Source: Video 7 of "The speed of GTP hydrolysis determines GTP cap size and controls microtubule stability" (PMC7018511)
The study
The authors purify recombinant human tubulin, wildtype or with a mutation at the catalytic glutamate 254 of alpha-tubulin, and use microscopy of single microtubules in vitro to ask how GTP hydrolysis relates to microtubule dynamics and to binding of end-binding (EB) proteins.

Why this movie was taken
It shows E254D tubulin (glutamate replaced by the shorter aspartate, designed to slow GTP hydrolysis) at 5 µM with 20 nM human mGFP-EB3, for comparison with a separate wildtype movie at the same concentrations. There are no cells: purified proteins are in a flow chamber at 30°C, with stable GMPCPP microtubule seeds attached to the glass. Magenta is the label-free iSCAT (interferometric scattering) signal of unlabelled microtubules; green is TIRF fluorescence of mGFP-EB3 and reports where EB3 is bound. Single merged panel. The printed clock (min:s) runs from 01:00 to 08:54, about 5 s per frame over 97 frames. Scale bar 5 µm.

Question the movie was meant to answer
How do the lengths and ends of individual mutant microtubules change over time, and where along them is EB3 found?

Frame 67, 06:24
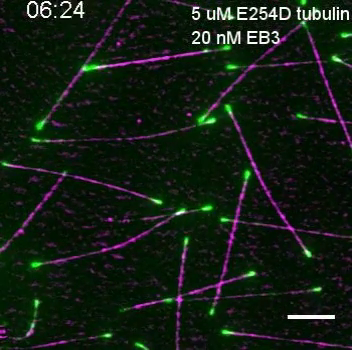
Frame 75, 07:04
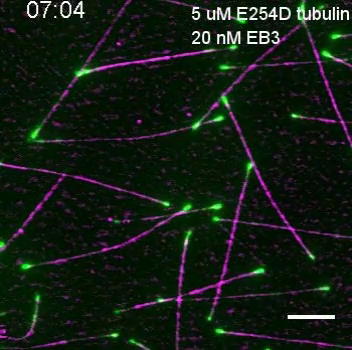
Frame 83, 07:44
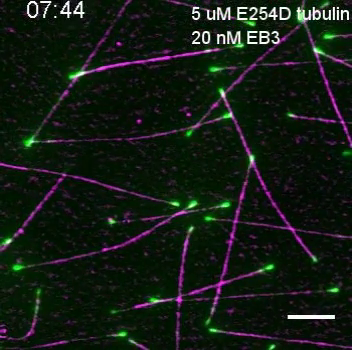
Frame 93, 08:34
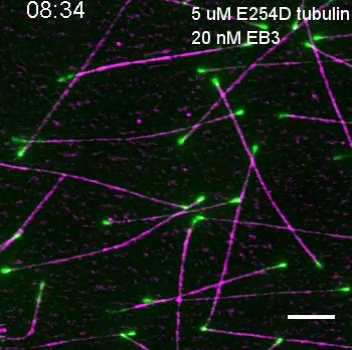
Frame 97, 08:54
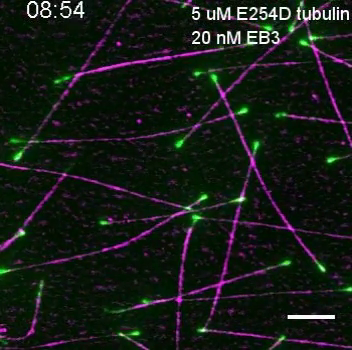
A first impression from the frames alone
A microtubule end nearly loses its EB3, does not shrink, then regrows. Seen in frames: from about 06:40 this end slows and its mGFP-EB3 fades, to only a trace around 08:04. The iSCAT lattice stays visible almost to the tip, so lifting from the glass is a poor explanation. The end never retreats. EB3 then returns and growth resumes at a normal or faster pace by 08:54. Known: loss of the EB-binding region usually precedes catastrophe. Inference: E254D lattice may survive with a very small cap, have a stabilised state that EB3 reports poorly, or shrink too slowly to have been caught before assembly recovered. This separates 'cap seen by EB3' from 'protection against catastrophe' better than the steady ends do.

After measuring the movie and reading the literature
Mutant microtubule end stalls, dims, then regrows
One of 22 tracked ends of microtubules that hydrolyse GTP slowly almost stopped growing for about 80 seconds and lost roughly 70% of its EB3 cap marker, yet never measurably shrank before growth resumed.

What could not be tested comes first: tip height, raw unsaturated EB3, and survival of wildtype ends through stalls of equal length. The cause of the stall and the structure of the tip are therefore open.

The event itself is real, in 1 of 22 long end tracks. The lower end of the long diagonal E254D microtubule grew at about 20 nm/s, slowed to 2.5-5 nm/s from about frame 71 to 88, then grew at about 30 nm/s. Its EB3 comet fell to 27% at frame 84 and was back to 77% at frame 97. The iSCAT front moved back by no more than half a pixel. The other end of the same microtubule went on at 26 nm/s and neighbouring comets stayed bright, so bleaching or focus do not explain it.

The first reader's interpretation needs trimming. A distinct comet remains throughout, and the end slowed with or slightly before the EB3 loss. A comet is made by growth and removed by hydrolysis, so a stalled end should dim. With the paper's 15.6 s lifetime (Fig 3j), the measured speeds predict a minimum of 0.25 against 0.27 observed. The fit is incomplete: timing prefers about 45 s, which predicts 0.41, and the comet stayed weak during fast regrowth. Wildtype caps fail at 15-30%, and E254D comets start about three times brighter than wildtype, so survival at 27% with continued slow growth is not a paradox. 'Cap seen by EB3' and 'protection' are not separated here.

A tapered tip is possible. A wisp is visible ahead of the tip and the EB3 front leads the iSCAT front by 0.2-0.4 um. But iSCAT ahead of the tip did not rise and similar green was present in two frames before the stall, and no second comet is resolved. Lifting also remains possible: tracks at one bundle end lost half their EB3 without slowing after a crossing.

Repeats are weak. A second dimming lay beside crossing microtubules. The displayed wildtype microtubules mostly go into catastrophe, although brief deep dips without catastrophe occur in 7 of 13 crude runs. Video 5 is too crowded and video 4 was not examined.

The parts of the source paper read do not describe the event, but Figure 3 and its text contain the ingredients: rare catastrophe, long-lived caps and stable partial ends. The nearest known result is CLASP-dependent stalling and tip repair. What is left as new is one E254D end doing something similar without CLASP. I score it as a new case of a known kind, of modest interest.

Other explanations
(1) Lattice protected without an EB-visible cap, or a stabilised state EB3 reports poorly: about 10%. For: no shrinkage during about 80 s near stall; timing mismatch of the cap model. Against: EB3 never vanished and slow growth continued. (2) Tip lifting contributes to the fade: about 15%. For: lower tip iSCAT; and two tracks at the left end of the upper bundle (19 and 21, possibly one comet counted twice) fall to 50% and 42% near frames 93-94 without slowing, after crossing another microtubule, so EB3 can dim here without a stall. Against: this front itself stalls and no crossing lies at the tip. (3) Bleaching, focus or scaling: under 3%; whole-field green declines slowly, but neighbours stay bright and this end recovers. (4) Shrinkage missed between 5 s frames: under 5%; tens of nm possible, a wildtype-like collapse would be obvious. (5) A surface obstruction as trigger of the stall: about 15%, compatible with the best explanation, untested.

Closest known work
Nearest: PMC6035287 (Aher 2018; passages opened): ends slow or lose protofilaments without catastrophe and are repaired by a faster rear comet; TOG2-S gives pauses or very slow growth up to about 60 s with weak residual EB. Same outcome; it needs CLASP domains. PMC4829430 (Duellberg 2016; passages opened): cap follows growth speed and fails at 15-30%; wildtype tubulin, Mal3, washout. PMC8713758 (passages opened): EB3 loss marks growth perturbations followed by catching-up comets; uses stabilising drugs. PMC7018511 (source, opened): E254D split and re-joining comets. PMC9064298 (abstract only): growth fluctuations with and without GTPase. Left as new: one E254D end, with no CLASP or drug, passing through an approximately 80 s near-stall and deep EB3 dip without catastrophe.

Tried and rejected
First kymograph path missed the microtubule; first front finders jumped to specks and a neighbouring comet; replaced by backward tracking. Speed against intensity over 22 tracks: r=0.66 here, but near zero or negative in many ends (for example -0.57 in track 21), so no general speed-cap law is shown by this movie. The iSCAT wisp measure came out flat, so the tapered-tip claim was lowered. Video 5 tracks jumped between crossings and were discarded. Wildtype dips rest on paths set by eye and may include path misses.

